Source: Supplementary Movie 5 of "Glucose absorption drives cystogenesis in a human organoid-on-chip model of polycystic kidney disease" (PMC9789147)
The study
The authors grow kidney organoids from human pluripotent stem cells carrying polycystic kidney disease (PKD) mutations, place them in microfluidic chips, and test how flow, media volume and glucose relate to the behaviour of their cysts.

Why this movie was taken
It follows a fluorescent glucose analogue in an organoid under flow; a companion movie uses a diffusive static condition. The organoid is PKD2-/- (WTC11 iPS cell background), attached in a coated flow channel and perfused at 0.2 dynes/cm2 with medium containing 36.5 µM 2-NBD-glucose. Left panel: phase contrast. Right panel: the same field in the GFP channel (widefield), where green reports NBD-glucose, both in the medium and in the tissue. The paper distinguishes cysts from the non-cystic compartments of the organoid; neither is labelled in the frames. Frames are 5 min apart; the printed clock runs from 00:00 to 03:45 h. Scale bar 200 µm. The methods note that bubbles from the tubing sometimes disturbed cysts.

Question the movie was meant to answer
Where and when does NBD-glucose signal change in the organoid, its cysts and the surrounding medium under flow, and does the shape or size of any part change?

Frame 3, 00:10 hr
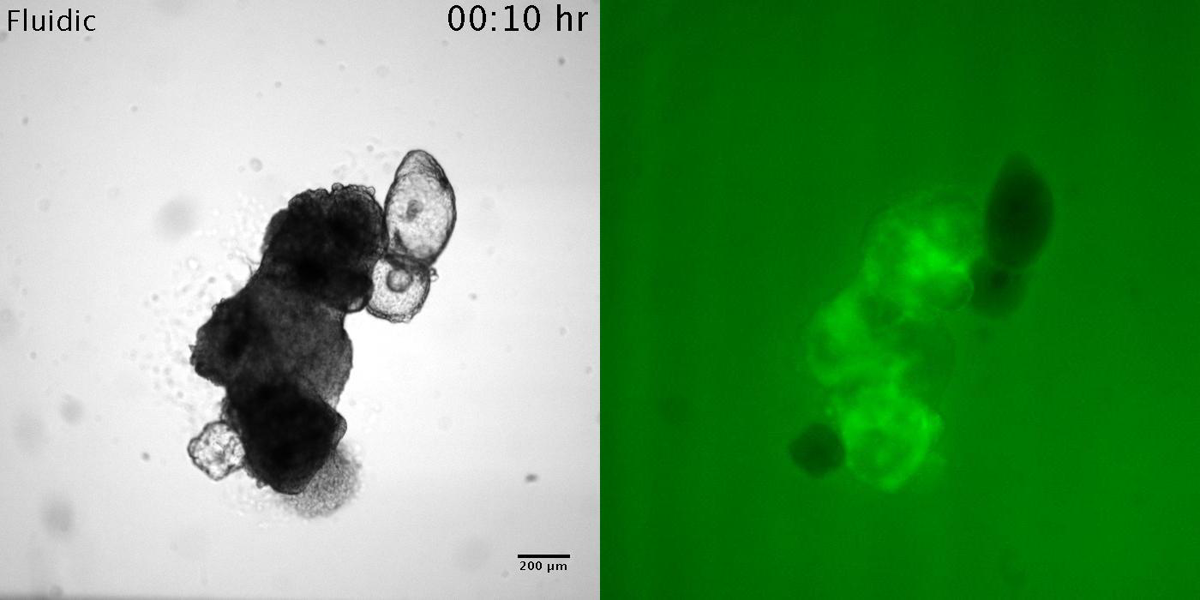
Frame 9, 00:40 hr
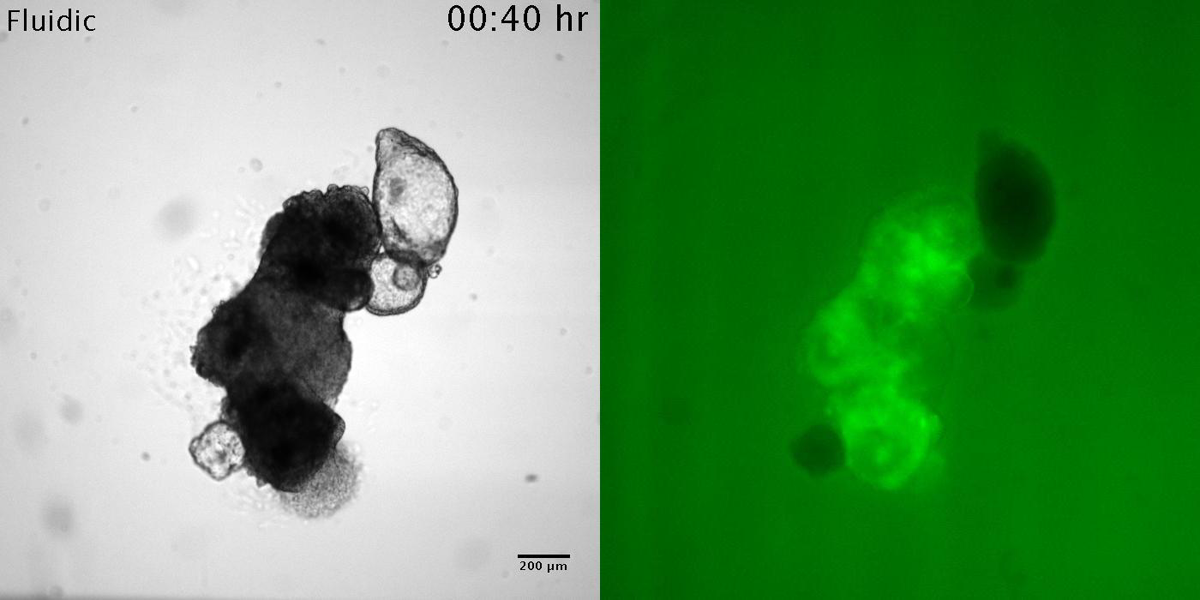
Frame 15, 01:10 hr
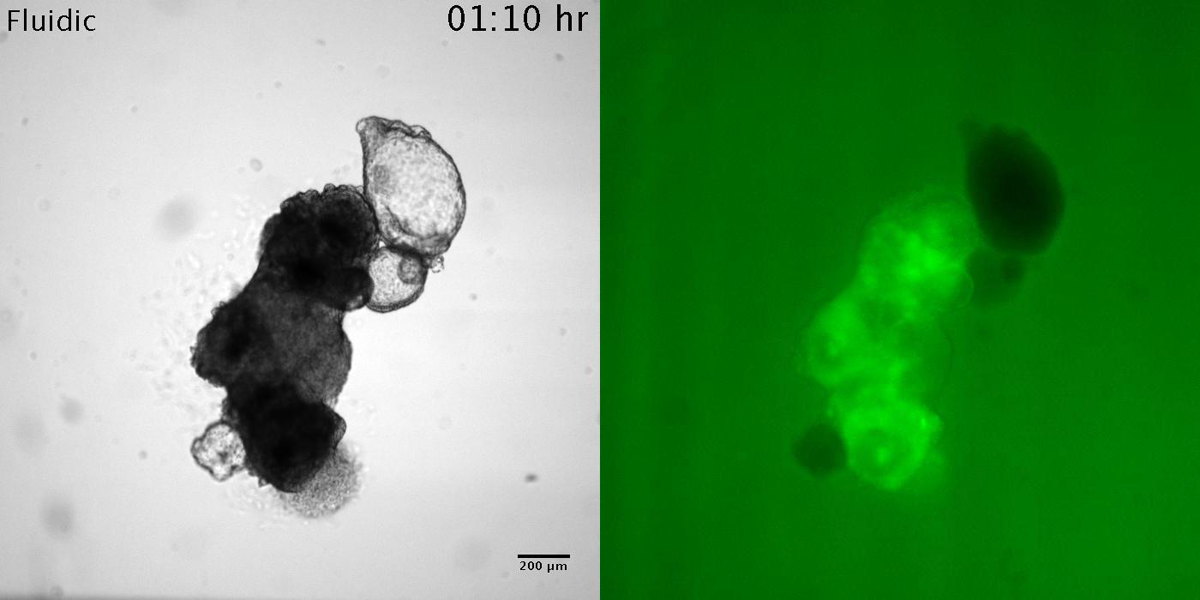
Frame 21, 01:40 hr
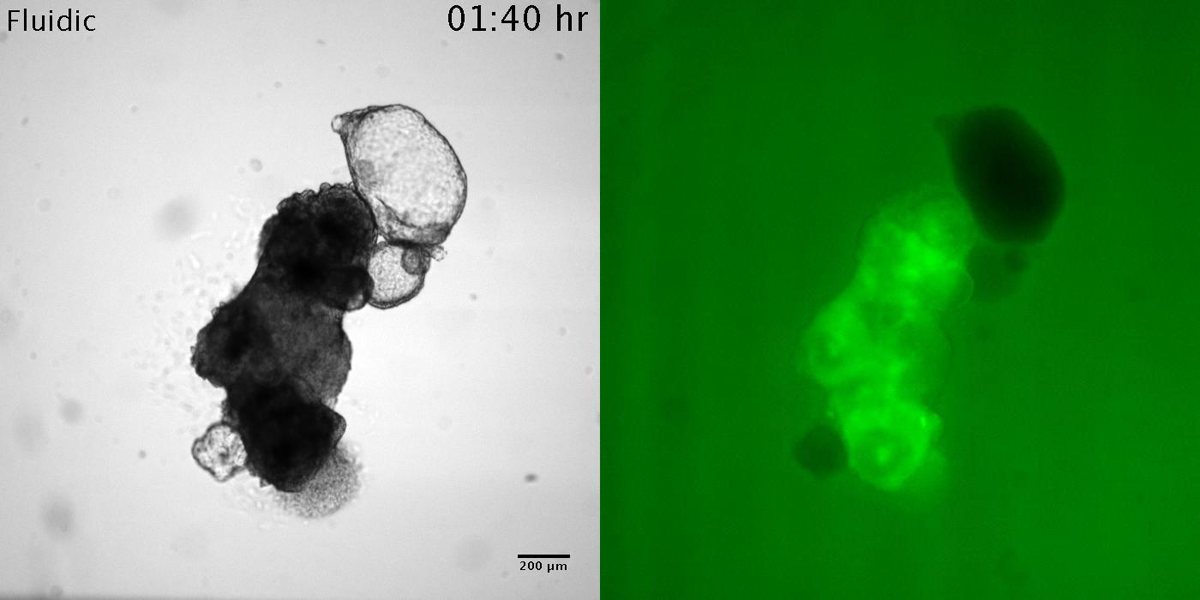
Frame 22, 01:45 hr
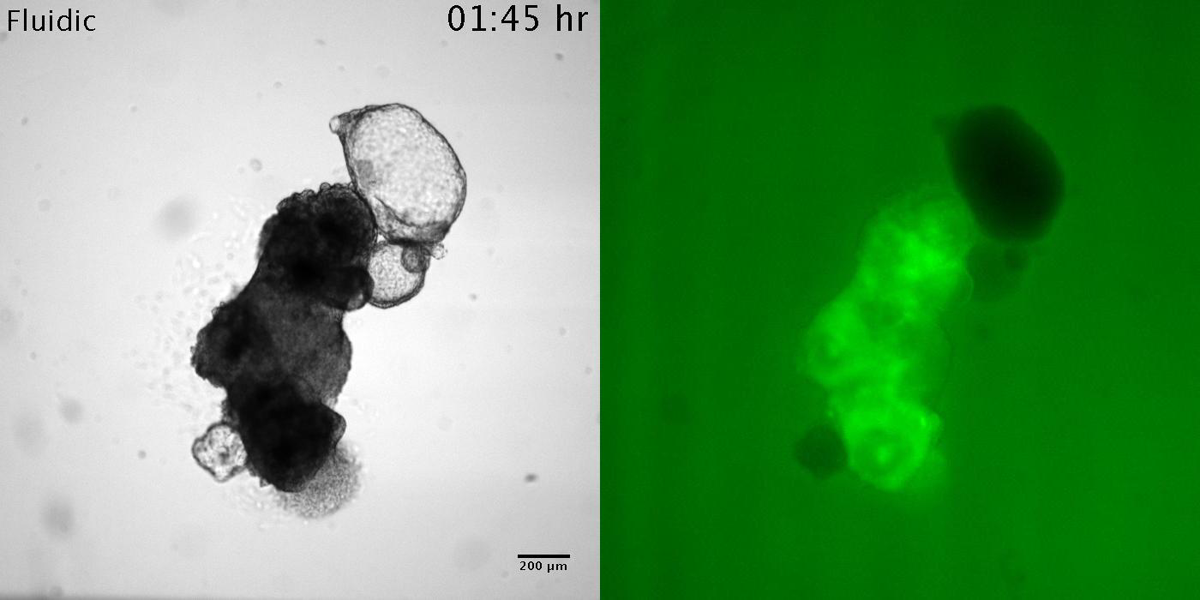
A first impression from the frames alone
Cyst cycles through slow filling, sudden partial collapse and refilling. Seen: the outline grows for about 1.5 h, shrinks sharply between 01:45 and 01:50 with a crinkled wall, regrows, shrinks again between 03:15 and 03:20, and starts regrowing by 03:45. The notes put the first loss near half the volume and the second near a quarter. Inference: slow solute-driven water entry is interrupted by a brief opening that reseals within one or a few frames, so the epithelium may act as a relief valve. Loss this fast is hard to explain by reabsorption across an intact wall. Flow pulses or bubbles, which the methods admit, remain real alternatives. Volume is inferred from a projection.

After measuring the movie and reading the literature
Kidney cyst fills, suddenly deflates, and refills
One fluid-filled cyst on a lab-grown kidney organoid swells for 1.7 hours, loses about half its fluid within five minutes, refills and then partly deflates again, a "breath-like" cycle that the source paper already plots and attributes to rupture of the cyst wall.

The cause is untested: nothing here images a hole, a junction, pressure or bubbles, and everything below rests on two events in one cyst.

What is seen is solid. The larger paired cyst grows 2.27-fold in projected area by 01:40, loses 32% between 01:45 and 01:50, regrows to 2.09-fold by 02:45, drifts down, loses 18% between 03:15 and 03:20, and grows again. Estimated volume losses are 45% and 25%. The cyst excludes fluorescent medium, and its integrated shadow falls by 52% and 32% at the same steps, which tilting or flattening alone would not do. Body and debris do not move, and focus and background are steady.

The best explanation is a brief opening of the wall. The first loss is at least 12 times faster than filling, the wall wrinkles, and growth resumes by the next frame after both events. The shadow rebuilds at 42.7, 41.6 and 41.0 units per minute in the three fillings, equal within error. Not all evidence agrees. By outline, the third filling is 25% slower. At matched volume the shadow is 9-24% weaker after the events, so some medium may have entered or the cyst may be flatter. The second loss starts at a smaller size, after slow decline and ten minutes after a fibre landed over the cyst.

A rechecked control also changed. My earlier box for the neighbouring cyst was misplaced. Correctly placed, its rim moves about 5 um outward at the first loss and hardly at the second, without a step in its green signal. That is far too little to hold the lost fluid. Drainage into the opaque body, or a bubble passing between frames, remains possible. A regulated relief valve has no support here.

Elsewhere, 0 of 3 short movies opened show an abrupt collapse and refill; one of three Movie 7 cysts may, by eye.

The paper already reports this. It describes 'breath-like' expansion and deflation under flow and suggests rupture. The top fluidic trace of Fig. 2g matches my curve in both drops, plateau and end time, so it is almost certainly this cyst. The paper calls the oscillation unique to flow; one diffusive static trace in the same panel also drops suddenly, though it barely regrows. Fig. 1 and Supplementary Figs 1-3 do not show collapses. Inflation-rupture cycles are known in Hydra spheroids. What remains new is a modest measurement of refill rate and dye exclusion in one cyst, so I score it low.

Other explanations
1) Bubble, flow pulse or debris tears the wall. For: Methods admit bubbles; a bubble is visible in Movie 4; fibre on the cyst before event 2. Against: body and debris do not move at either event, no bubble in view; but the body is attached and frames are 5 min apart, so a passing bubble would leave little trace. As trigger: 30% for event 1, 40-45% for event 2. 2) Drainage into the neighbouring cyst. For: they touch, and its rim moves 5 um outward at event 1. Against: rough estimate, at most about 1 nl gain if all of it were swelling, against 26 nl lost, and its green does not step down. 3%. Drainage into the opaque body: untested, 10%. 3) Tilt, flattening or focus with constant volume: integrated shadow should then stay, but fell 52% and 32%; assumes no large dye entry. <5%. 4) Fast reabsorption or contraction with intact wall: <5%. 5) Splice or display: clock continuous, rest of the field unchanged, <1%.

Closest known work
PMC9789147 (source, opened): same event, same rupture explanation, almost certainly this cyst. Left over: refill slopes and dye-shadow evidence for one cyst. PMC8664257 (opened): Hydra spheroids inflate osmotically, rupture at a critical stretch, deflate and reinflate; same sawtooth, different animal and time scale. PMC13137809 (word search only): no collapse, rupture or oscillation text. PMC12238380, PMC8460836 (search openings only): MDCK lumen pressure. Blastocyst collapse and re-expansion: a lead from general knowledge, not opened.

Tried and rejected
My first report said that the neighbour cyst was unchanged; that box was misplaced and the claim is withdrawn. I also said 'little medium came in'; narrowed to 'not fully exchanged' after the matched-volume test. Green thresholding misses the tapered tip and exaggerates area drops; replaced by the phase outline. Frame 30 outline failed. Frame-difference screen finds both known events (z 6.9, 6.3) and no comparable mid-movie collapse in Movies 1, 4, 6. Failed calls: 11 (Movie 8 not yet open), 35 (memory).

